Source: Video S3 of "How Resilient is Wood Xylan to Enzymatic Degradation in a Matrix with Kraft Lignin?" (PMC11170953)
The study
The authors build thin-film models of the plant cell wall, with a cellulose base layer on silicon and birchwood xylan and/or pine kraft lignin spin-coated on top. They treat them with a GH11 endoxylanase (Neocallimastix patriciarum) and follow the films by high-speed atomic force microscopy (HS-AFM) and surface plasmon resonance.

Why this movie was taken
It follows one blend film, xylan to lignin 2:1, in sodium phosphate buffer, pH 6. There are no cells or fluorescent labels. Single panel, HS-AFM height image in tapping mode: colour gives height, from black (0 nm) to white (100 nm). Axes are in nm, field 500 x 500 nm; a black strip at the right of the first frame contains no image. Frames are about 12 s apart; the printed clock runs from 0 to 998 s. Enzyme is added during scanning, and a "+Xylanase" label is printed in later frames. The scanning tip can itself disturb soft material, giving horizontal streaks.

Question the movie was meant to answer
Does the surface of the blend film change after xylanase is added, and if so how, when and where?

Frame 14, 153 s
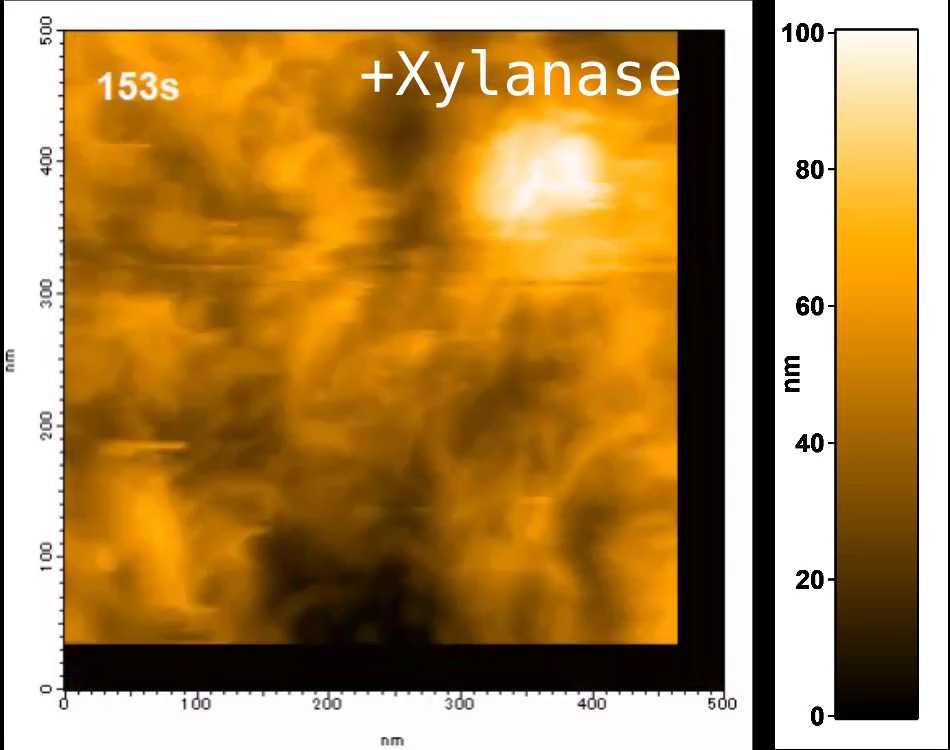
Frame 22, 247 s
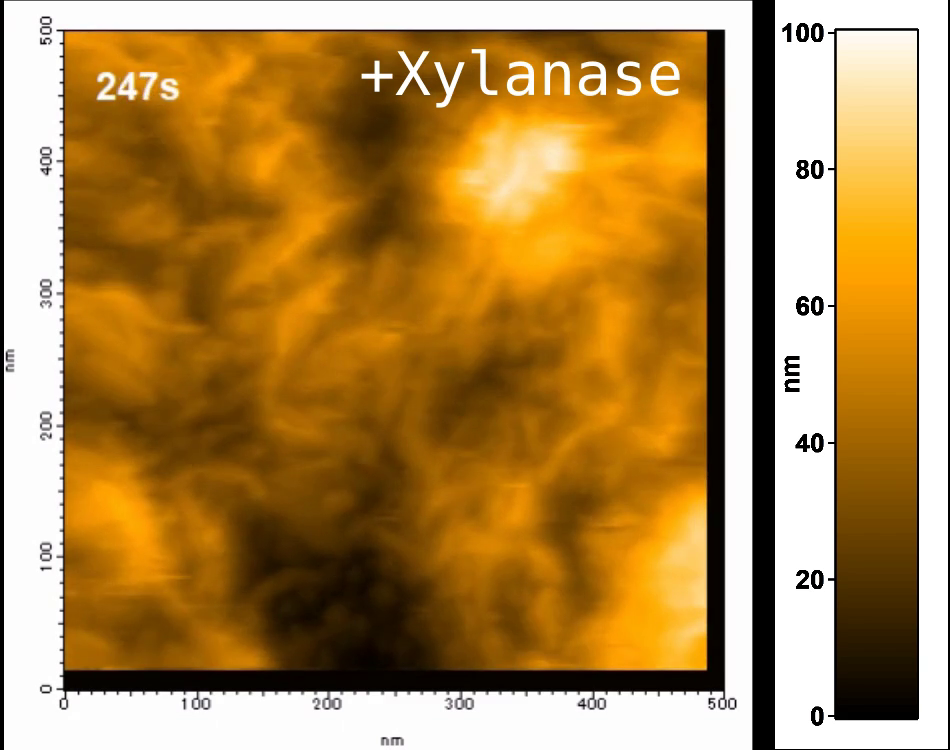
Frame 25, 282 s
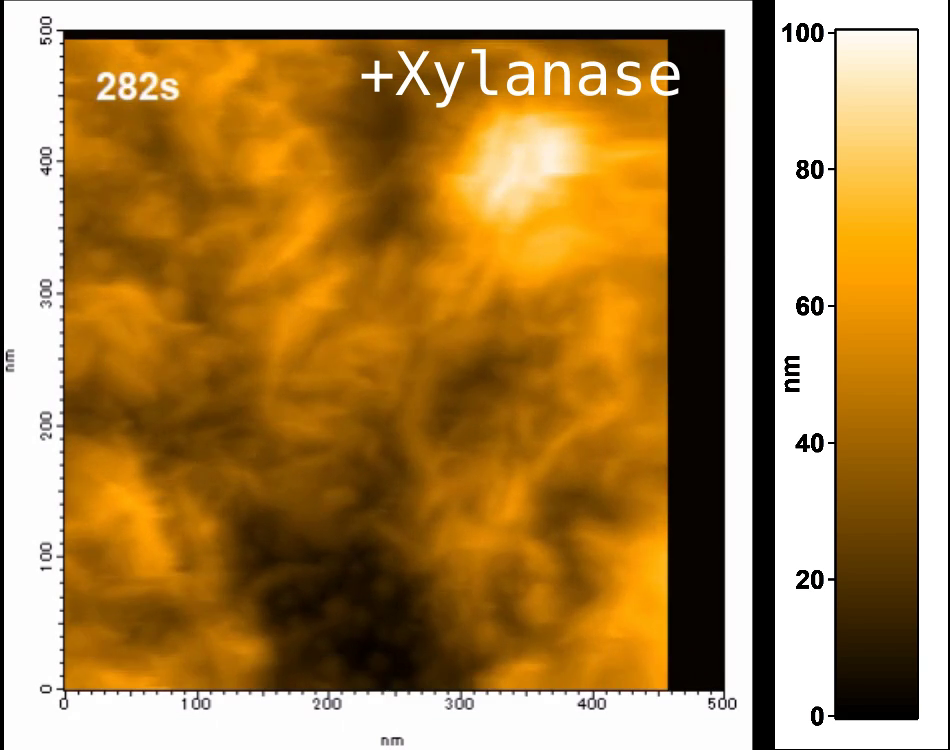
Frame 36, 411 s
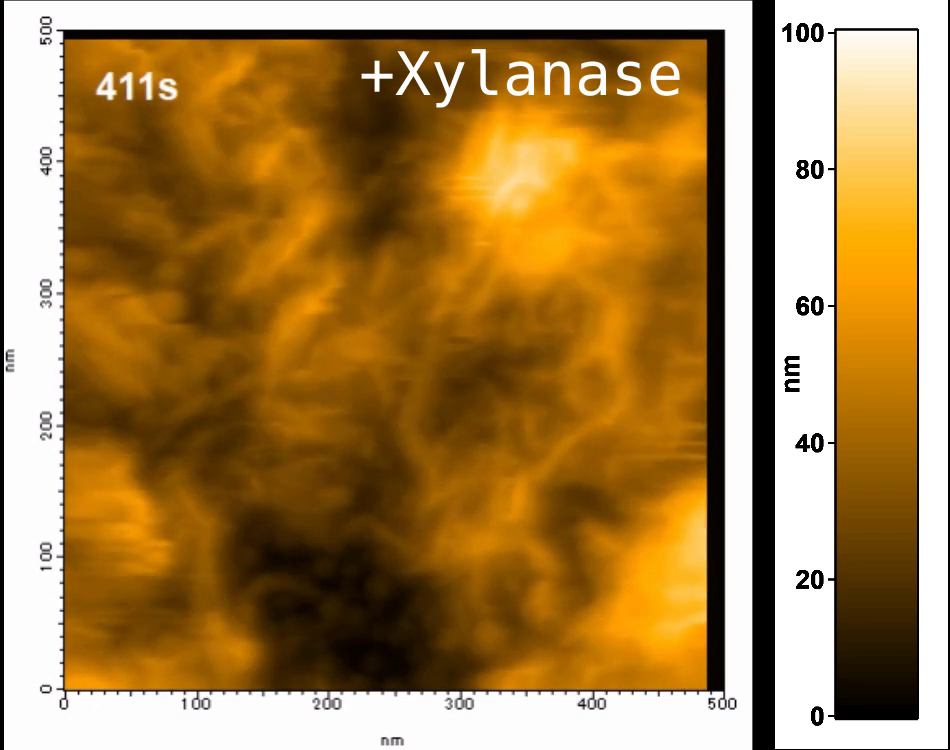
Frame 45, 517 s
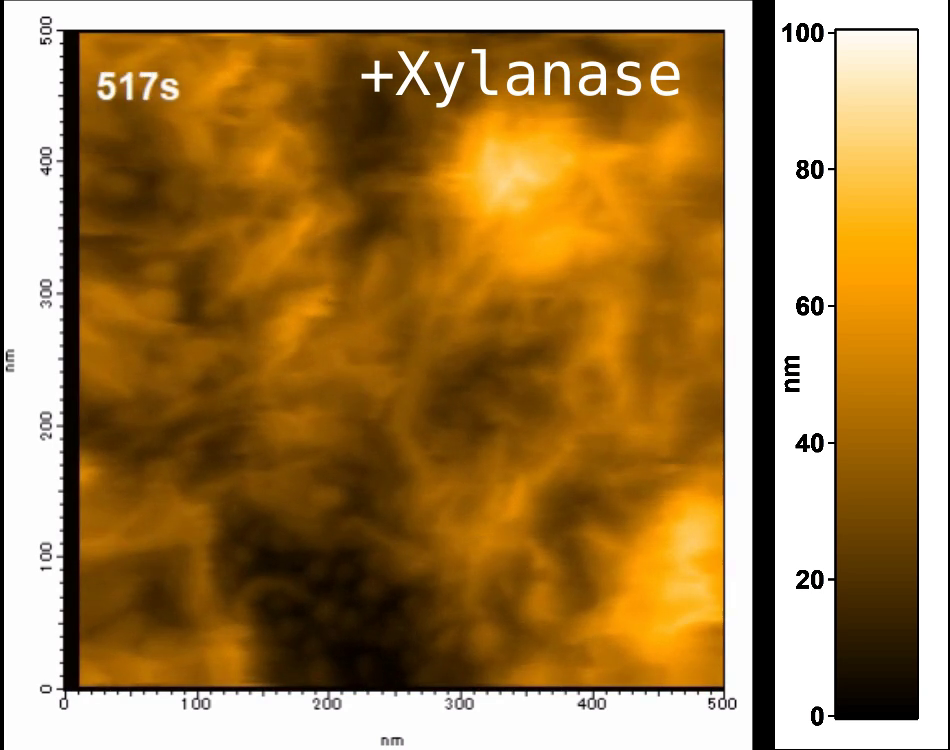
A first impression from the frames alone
Topography partly inverts: the tallest aggregate ends as a low, grain-poor gap, while the deepest depression ends as a densely grained area. Seen: the aggregate is the tallest body at 153-517 s (about 82-100 nm). After it is notched, hollowed and lost (622-822 s), its site and the adjoining ground form the darkest, sparsest part of the film at 892-998 s, with only a few scattered grains. The depression, near 0 nm at the start, keeps a close-packed carpet of small grains. Known: a GH11 xylanase cuts xylan but not lignin. Inference: if the grains are lignin-rich, the tallest mass was probably mostly xylan or loosely held material, so height in the intact film gave the wrong guide to resistance. Thick spots may be xylan-rich swollen gel, and thin spots a lignin-particle layer with little xylan over it. The notes report the aggregate's loss but not how few grains it left.

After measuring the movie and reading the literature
Tallest mound leaves a bare patch
In one xylan-lignin film treated with xylanase, the spot under the tallest mound ends up with few of the round particles that remain elsewhere, while the lowest spot shows a carpet of small ones, much as the paper's own diagram of xylan mounds over gaps in the lignin would predict.

Two things must come first. The film does not invert as a whole: initial height does not predict final height (r -0.11 to 0.01). And the cause is untested: no chemical map exists, and the tip was scanning throughout.

What is seen is narrower. The film begins as a tangled gel with one prominent mound at upper right and a low hollow at bottom centre. Under xylanase and the scanning tip the mound falls from about 87 to 12 nm, while the hollow stays near 10-13 nm apart from a passing re-levelling step around 857-927 s. After registration, with only 14 and 9 nm of drift, the gap lies under the mound. It ends with 2.8 grains per 10^4 nm2 against 6.8 for the field, and a fine fibrous floor shows through. The hollow has 12.3, small and close packed, but is still lower than the average final surface. Only 1 of the 2 tall bodies in this field ends clearly emptier; the other ends at the field's mean height.

I then varied the grain detector. In this movie the grain deficit under tall areas reaches p<0.05 in only 3 of 32 settings, and coverage is not significantly lower. The excess of bare floor under the tallest tenth (0.34 vs 0.10, p=0.007) is the better-supported number.

The other blends give mixed support. Height inverts in neither; there, high ground tends to end higher (r=+0.30 and +0.83). Fewer grain peaks lie under the tallest tenth in both, but coverage is lower only in 1:1, so in 1:2 coarser grains may be the reason. Over all three fields, 11 of 11 tall bodies have fewer grain peaks, 9 of 11 lower coverage, and 8 of 11 more floor.

The best reading is that this mound was mostly swollen xylan reaching the cellulose, and the hollow a thin lignin layer like the pure lignin film. Identities are inferred from appearance. Tip sweeping is a real rival: a large grain beside the mound smears and is gone by about frame 77.

The source paper already gives this account. It says xylan domains touched the cellulose and left cracks in the lignin layer, and its Figure 4 draws xylan domes over gaps in the lignin. It also warns that the tip removes xylan. Inverted topography when one phase of a demixed film loses mass is known from cellulose blends (PMC6509480). What is left is a before-and-after match at one mound, with weak counts from two other films.

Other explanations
1) Tip sweeping removed grains along with the mound (about 20% as main cause; some contribution likely). For: streaks, and a large grain near x 345, y 305 nm, clear in frames 66-73, smears and is gone by about frame 77; the authors say the tip could not be kept from removing xylan. Against: neighbouring large grains stay. Untested: no unscanned treated area is shown.
2) Levelling or display artefact (5% or less for the gap). It explains part of the reversal at 857-927 s, but the gap remains in frames 83-86 and in the grain pattern.
3) Coarser grains, hence fewer peaks per area: likely the main reason in 1:2, where coverage under the tallest 10% is not lower and the deficit vanishes at the strictest threshold (p 0.43-0.45), and part of it in 1:1. It does not explain the bare floor at this mound.
4) Chance: one striking body in one field (about 5%); the floor excess has p=0.007, but several cut-offs were tried.

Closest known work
PMC11170953 (source, opened) is nearest: same film, mechanism and scheme (Fig. 4). Left as new: only the before/after match at one place, and the site-by-site counts.
PMC6509480 (opened): TMSC/HPCE blend films take an 'inverted morphology' when one phase loses mass on regeneration. Same principle; other polymers, no enzyme or live imaging.
PMC11898079 (opened, passages only): HS-AFM of xylan assemblies under a GH11 xylanase; the passages seen have no lignin layer.
PMC9107766 (abstract only): lignin inhibits GH11 xylanases; no topography.
PMC6836219 (abstract only): selective dissolution of one phase from a blend film; different material.

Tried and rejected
Film-wide height inversion: rejected. 'Darkest at 892 s' as a pure height measure: rejected, partly re-levelling. Misregistration: rejected. A robust grain deficit under tall areas in this movie: not upheld when settings were varied. Two scripts stopped on errors (ends of) and were rewritten; only their completed printouts are used. Literature searches found no paper relating initial height to residual grain density in a xylan-lignin film; that is a limited search.

